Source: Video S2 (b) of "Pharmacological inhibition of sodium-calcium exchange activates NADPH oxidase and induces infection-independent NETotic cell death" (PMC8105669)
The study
The authors isolate neutrophils from the blood of healthy human volunteers, treat them with amiloride and its analogs, and ask how these drugs affect the cells, including their ion balance and the release of neutrophil extracellular traps.

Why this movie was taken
To follow intracellular ions in living cells after adding the amiloride analog MIA (final 75 µM, added at time 0). Cells were loaded with Fura Red AM (calcium, shown in a separate movie) and CoroNa Green AM (sodium). Here green is CoroNa Green, brighter when intracellular sodium is higher; blue is Hoechst 33342 in the nuclei. Single panel, cells in a glass-bottom dish, one frame every 20 s, printed clock in min:s from 00:00 to 08:40. Scale bar 10 µm.

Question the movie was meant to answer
Does the intracellular sodium signal change over time after the drug is added, and if so, when and in which cells?

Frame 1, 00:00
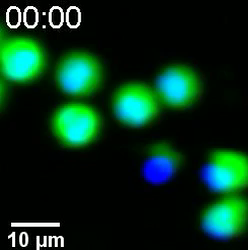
These human blood neutrophils hold their sodium far below the level outside: the Na+/K+-ATPase pumps it out, while exchangers and channels let it leak back in. One important entry route is NHE1, which brings in one sodium ion for each proton it expels and so ties sodium to cytosolic pH; the Na+/Ca2+ exchanger ties it to calcium. In other work, pH and calcium both influence NET release, and acid conditions impair it (PMC5145884). MIA is a strong NHE1 inhibitor, so blocking exchange alone should reduce sodium entry and acidify the cytosol. At 75 µM, however, it may also act on other transporters, mitochondria or membranes, so sodium could rise instead.

At time 0 most cells are rounded, about 8 µm across, with compact, often lobed Hoechst-stained nuclei and no spread-out DNA, so no NETs are evident. They retain CoroNa Green, which suggests largely intact membranes, but its brightness varies between neighbours. Because the dye is not ratiometric, uneven loading could explain this as well as different sodium levels, so each cell must serve as its own baseline. One smaller cell, about 6 µm across, combines a bright, round, unlobed nucleus with little CoroNa signal. In the companion calcium recording the same cell holds Fura Red as well as most neighbours do, so a leaky membrane is unlikely; it may be a shrunken apoptotic neutrophil or a contaminating lymphocyte.

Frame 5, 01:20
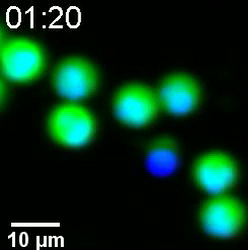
Over the first 80 s the neutrophils hold their sodium signal roughly steady. Bright and dim cells keep their CoroNa ranking, and none shows a sustained rise or fall, so there is no sign yet of a large sodium influx or pump failure. A modest drop from NHE1 block could be missed, and the brightest cells may be too near saturation to show a small rise.

Several cells shift by a few micrometres, mostly in the first 20 s, while two stay put. The movers remain round and put out no visible pseudopods, so they are probably loosely attached cells jostled by drug addition rather than crawling. The nuclei that seemed to protrude from some cells at time 0 soon sit within the CoroNa outline, so that offset was probably movement between channel exposures.

The poorly labelled cell keeps its faint CoroNa cap, so it is not visibly losing more dye. Nuclei stay compact, with no DNA release.

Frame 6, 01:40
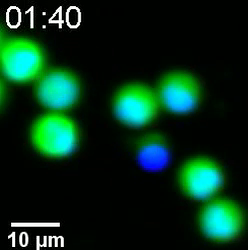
The neutrophils still hold their sodium signal roughly steady 100 s after drug addition. CoroNa brightness keeps its ranking among cells, and no cell brightens or dims clearly, so neither large sodium entry nor pump failure is evident.

What changes is position. Two touching neutrophils shift together by about 4 µm, a third moves about 3 µm and the poorly labelled cell about 2 µm, while three others barely move, which rules out simple stage drift. The pair keeps its spacing and no cell polarizes, so weakly attached cells are probably being carried by fluid or rolling. This renewed movement weakens my earlier idea that the jolt of drug addition alone explains the motion.

In the upper cell of the pair, the Hoechst signal becomes broader and more central. Rotation, or movement between exposures, is likelier than chromatin loosening, unless it persists. No DNA leaves any cell.

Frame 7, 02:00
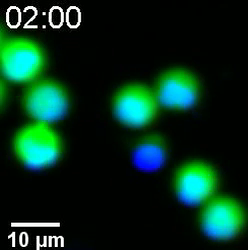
The neutrophils still show no clear sodium response two minutes after drug addition: CoroNa stays within about 4% of its starting level in the cells bright enough to read but not saturated, and bright and dim cells keep their ranking. A small change from NHE1 block remains undetectable by eye.

The touching pair again moves together, by roughly 3-4 µm. The lobed nucleus of its lower cell turns from one side to the pole away from its neighbour, supporting rolling or rotation of loosely held cells. That cell also shows a small CoroNa-filled point, about 1 µm long, at the contact. It trails the movement, so it may be membrane tethered to the neighbour and pulled out; but in the companion calcium recording a bright spot already sits on that cell's rim 20 s earlier, away from the contact, so a small bleb or attached fragment is as likely. It shows no dye escaping.

Elsewhere a platelet-sized body about 3 µm across reaches one of the other touching neutrophils and docks on it. It is very faint in CoroNa but clear with Fura Red, and carried no Hoechst signal before contact, so it is probably a platelet or other anucleate fragment.

The upper cell's Hoechst signal stays fairly broad but becomes off-centre again, so rotation still explains it better than progressive chromatin loosening. No DNA is released, and the remaining cells move by about 2 µm at most.

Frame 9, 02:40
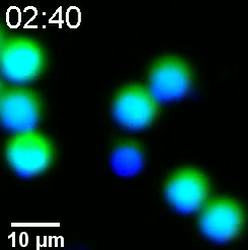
The neutrophils now begin to lose CoroNa signal while blue-channel signal rises in most of them, and the two changes start together, in the frames after 02:00. The unsaturated cells have dimmed by only 3-6% since then, so sodium is not surging, but the shift is shared; the CoroNa-poor cell dims too. The blue broadens from the nuclear area until it nearly fills most cells, except the CoroNa-poor one, whose round nucleus stays compact. Vehicle-treated cells in a companion movie keep their lobed nuclear outlines, so the change probably belongs to the drug. The small docked body, which carried no Hoechst signal before, also turns blue, so chromatin loosening is not the whole explanation. MIA entering the cells fits better, since amiloride-type compounds can fluoresce blue; Hoechst spreading into the cytoplasm is the main alternative.

Signal protrudes on the same side of most cells, as it does in vehicle-treated ones, so part of that offset is channel misalignment.

The touching pair no longer moves as a unit: its upper cell travels about 6 µm, swinging around its neighbour. The point on the lower cell shortens but remains at the contact, without visible dye loss, which fits a bleb or attached fragment at least as well as a stretched tether. No NET forms.

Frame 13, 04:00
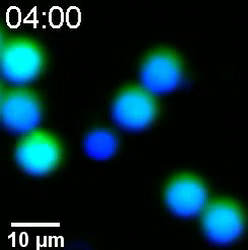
The neutrophils go on losing CoroNa signal, so cytosolic sodium is not surging and may be falling. Over 80 s it declines step by step in five intact cells, to roughly three quarters of their starting level; the two brightest show little change because they are saturated. NHE1 block with continued Na+/K+-ATPase export could produce this. Dye loss or quenching could too, and CoroNa is known to leak from other cells (PMC5045488). Bleaching is unlikely to be the main cause, because vehicle-treated cells filmed at the same interval lose little CoroNa over the whole movie. In the calcium recording of these same cells Fura Red falls as well, which by the dye's convention means calcium rises, but a shared fall of two dyes also fits leak or quenching.

The blue signal stays broad and cell-filling, so a one-frame artefact is unlikely, and no DNA spreads out.

The CoroNa-poor cell drifts about 6 µm, fastest in the first 20 s, without polarizing. Its CoroNa falls too, by roughly a fifth, so it shares the response although it does not gain cell-filling blue. The docked platelet-sized body follows its rounded neutrophil without growing, so it is firmly attached.

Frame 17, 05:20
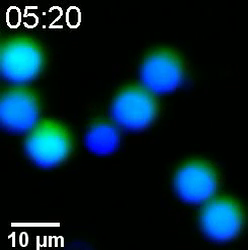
The CoroNa decline is now readable in every well-loaded neutrophil, so the drug is still causing no visible sodium surge. The intermediate cells dim gradually to about 60-65% of their starting level. The two brightest, which had seemed unresponsive, fade too, supporting the idea that saturation hid their earlier change. Such a shared fall fits lower cytosolic sodium, with NHE1 blocked while the Na+/K+-ATPase keeps exporting. Gradual dye loss or quenching would also act on all cells, and a non-ratiometric dye cannot separate these; bleaching alone would also dim vehicle-treated cells, which stay nearly steady over the same minutes. No cell swells or abruptly loses CoroNa, arguing against sudden membrane rupture.

Blue signal still fills most cells, but no DNA spreads out.

One of two touching neutrophils swings about 3.5 µm around its partner, mostly in the last 40 s, and keeps contact. A bright cell shifts nearly 3 µm. The CoroNa-poor cell reverses direction, jumping almost 4 µm and then coming partly back, which favours passive wandering of a loosely held cell over crawling.

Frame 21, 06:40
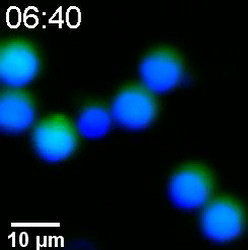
The neutrophils continue to lose CoroNa signal, so more than six minutes after drug addition there is still no visible sodium surge. The two brightest cells now fade plainly, including in the part of one that has little Hoechst overlap, so mixing of the two signals cannot explain the loss. The dimmer cells are down to about half their starting level. Broad blue signal persists while CoroNa falls, which makes a focus change less likely, although the blue is saturated. Continued pump export with NHE1 blocked would fit, but slow dye leak or acid-related quenching remain possible. The cells stay round and release no DNA, and none loses its dye abruptly, so there is no sign of rupture.

One bright neutrophil and the neighbour it touches shift slightly, the bright cell by nearly 2 µm, but the spacing between them widens by only about half a micrometre, so they remain essentially in contact. The CoroNa-poor cell moves nearly 4 µm, mostly in the last 40 s, and ends between that bright cell and another neighbour; without polarization, passive drift is still likelier than crawling. The lower pair shifts but stays in contact.

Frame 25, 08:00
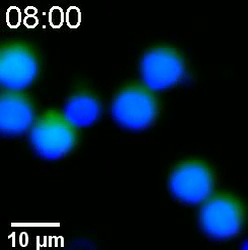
The neutrophils are still losing CoroNa signal at eight minutes, so no late sodium influx has appeared. The fall is gradual and clearest in the two brightest cells, including the cap of one with little Hoechst overlap. Dimmer cells have nearly levelled off at a little under half their starting signal, so the brightness gap between them narrows. Cytosolic sodium settling toward a lower level, with NHE1 blocked and the pump still exporting, would look like this. So would slow dye leak, which removes more absolute signal from brighter cells, so the narrowing does not separate these explanations.

Broad blue signal persists, but cells stay round, without visible swelling, rupture or DNA release.

The CoroNa-poor neutrophil-sized neighbour, if it is a neutrophil at all, moves about 3 µm, fastest between 07:20 and 07:40, leaving the neighbour on one side and ending against the bright cell on the other. It stays unpolarized, so loose drifting into contact is likelier than chemotaxis or engulfment. In the lower pair, one cell shifts about 1.5 µm without breaking contact.

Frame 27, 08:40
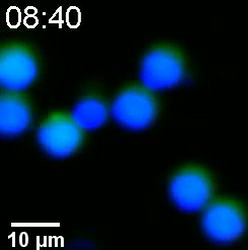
The neutrophils end the movie without a sodium surge. Over these last 40 s CoroNa slips only slightly, mainly in the two brightest cells, close to frame-to-frame flicker. The wider CoroNa rims on some cells come with small shifts of the blue signal, so they are not evidence of sodium entry. Across the whole movie, well-loaded cells hold steady for about two minutes, then fade gradually, the unsaturated ones to a little under half, with the brightest visibly fading last because they start saturated. Vehicle-treated cells in a companion movie lose little CoroNa and the EIPA movie shows a similar fade, so bleaching is unlikely and the drug is probably responsible. NHE1 block with continued pumping would fit, but without a sodium calibration dye leak and quenching remain open.

The bright neutrophil and the CoroNa-poor cell now travel together, about 1.5 µm, suggesting weak adhesion or shared fluid drag. In doing so the bright cell parts from the neighbour on its other side, their spacing widening by about 1.5 µm, and that neighbour shifts slightly the opposite way, so this is not stage drift. The lower pair also shifts 1-1.5 µm while touching. All remain round, with no visible rupture or DNA release; later NET formation remains untested here.

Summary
Neutrophils keep cytosolic sodium low because the Na+/K+-ATPase exports what exchangers and channels let in. NHE1 brings in sodium while expelling protons, so blocking it with MIA should lower sodium entry and acidify the cytosol.

From 00:00 to about 02:00, the cells hold their CoroNa signal roughly steady while several loosely attached ones shift by micrometres and a platelet-sized body docks on one. From 02:20, blue-channel signal spreads to fill most cells and, in the same frames, CoroNa starts to fall. By 04:00, five unsaturated cells are at about three quarters of their start. By 05:20, every well-loaded cell is readably fading, including the two brightest, whose earlier change saturation hid. The fade nearly levels off by 08:00-08:40, at a little under half in the unsaturated cells.

Continued pumping against reduced entry would fit, but so would dye leak or quenching. The cells stay round and show no visible swelling, rupture or DNA release.

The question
The sodium signal does change: it falls gradually and never surges. Compare 00:00 and 01:40, when CoroNa is bright, with 04:00, when intermediate cells have dimmed, and 06:40 and 08:40, when the two brightest have faded too. The small CoroNa-poor cell fades by about a third, mostly between 02:00 and 04:00.

The companion movies make this stronger. Vehicle-treated cells filmed at the same interval lose little CoroNa and keep lobed nuclei, so bleaching is unlikely and the drug probably causes the fall; EIPA gives a similar fade. CoroNa can report a rise, since several ionomycin-treated cells brighten within three minutes. The movie still cannot show that sodium itself fell: CoroNa is not ratiometric and uncalibrated, and the dye leaks from other cells (PMC5045488). The treatment rests on file order, although the preceding movie is clearly the calcium view of these same cells.

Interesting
1. Most cells gain a cell-filling blue signal from 02:20, together with the CoroNa fade. The docked body, with no Hoechst signal before, gains it too, so chromatin loosening is not enough; MIA accumulating and fluorescing, or Hoechst entering the cytoplasm, fits better. I am confident of the change, less of its cause. Image MIA-treated cells without Hoechst, and follow chromatin with a far-red DNA dye.

2. CoroNa stays steady for about two minutes before fading, and Fura Red in the same cells starts to fall at the same time, by about 40% overall, but hardly in vehicle. This could be sodium falling as calcium rises, or one process, such as drug entry, quenching or leaking both dyes. My confidence is moderate. Record pH and sodium together, calibrate with ionophores, and test MIA on the dyes in solution.

3. One small cell has a round, bright nucleus and little CoroNa from the start, yet holds Fura Red well, then wanders into contact with a bright neighbour and moves with it. It may be an apoptotic neutrophil or a lymphocyte; early clearance is speculative. Add annexin V, a neutrophil surface marker and a membrane-impermeant DNA dye, and follow the contact for longer without flow.

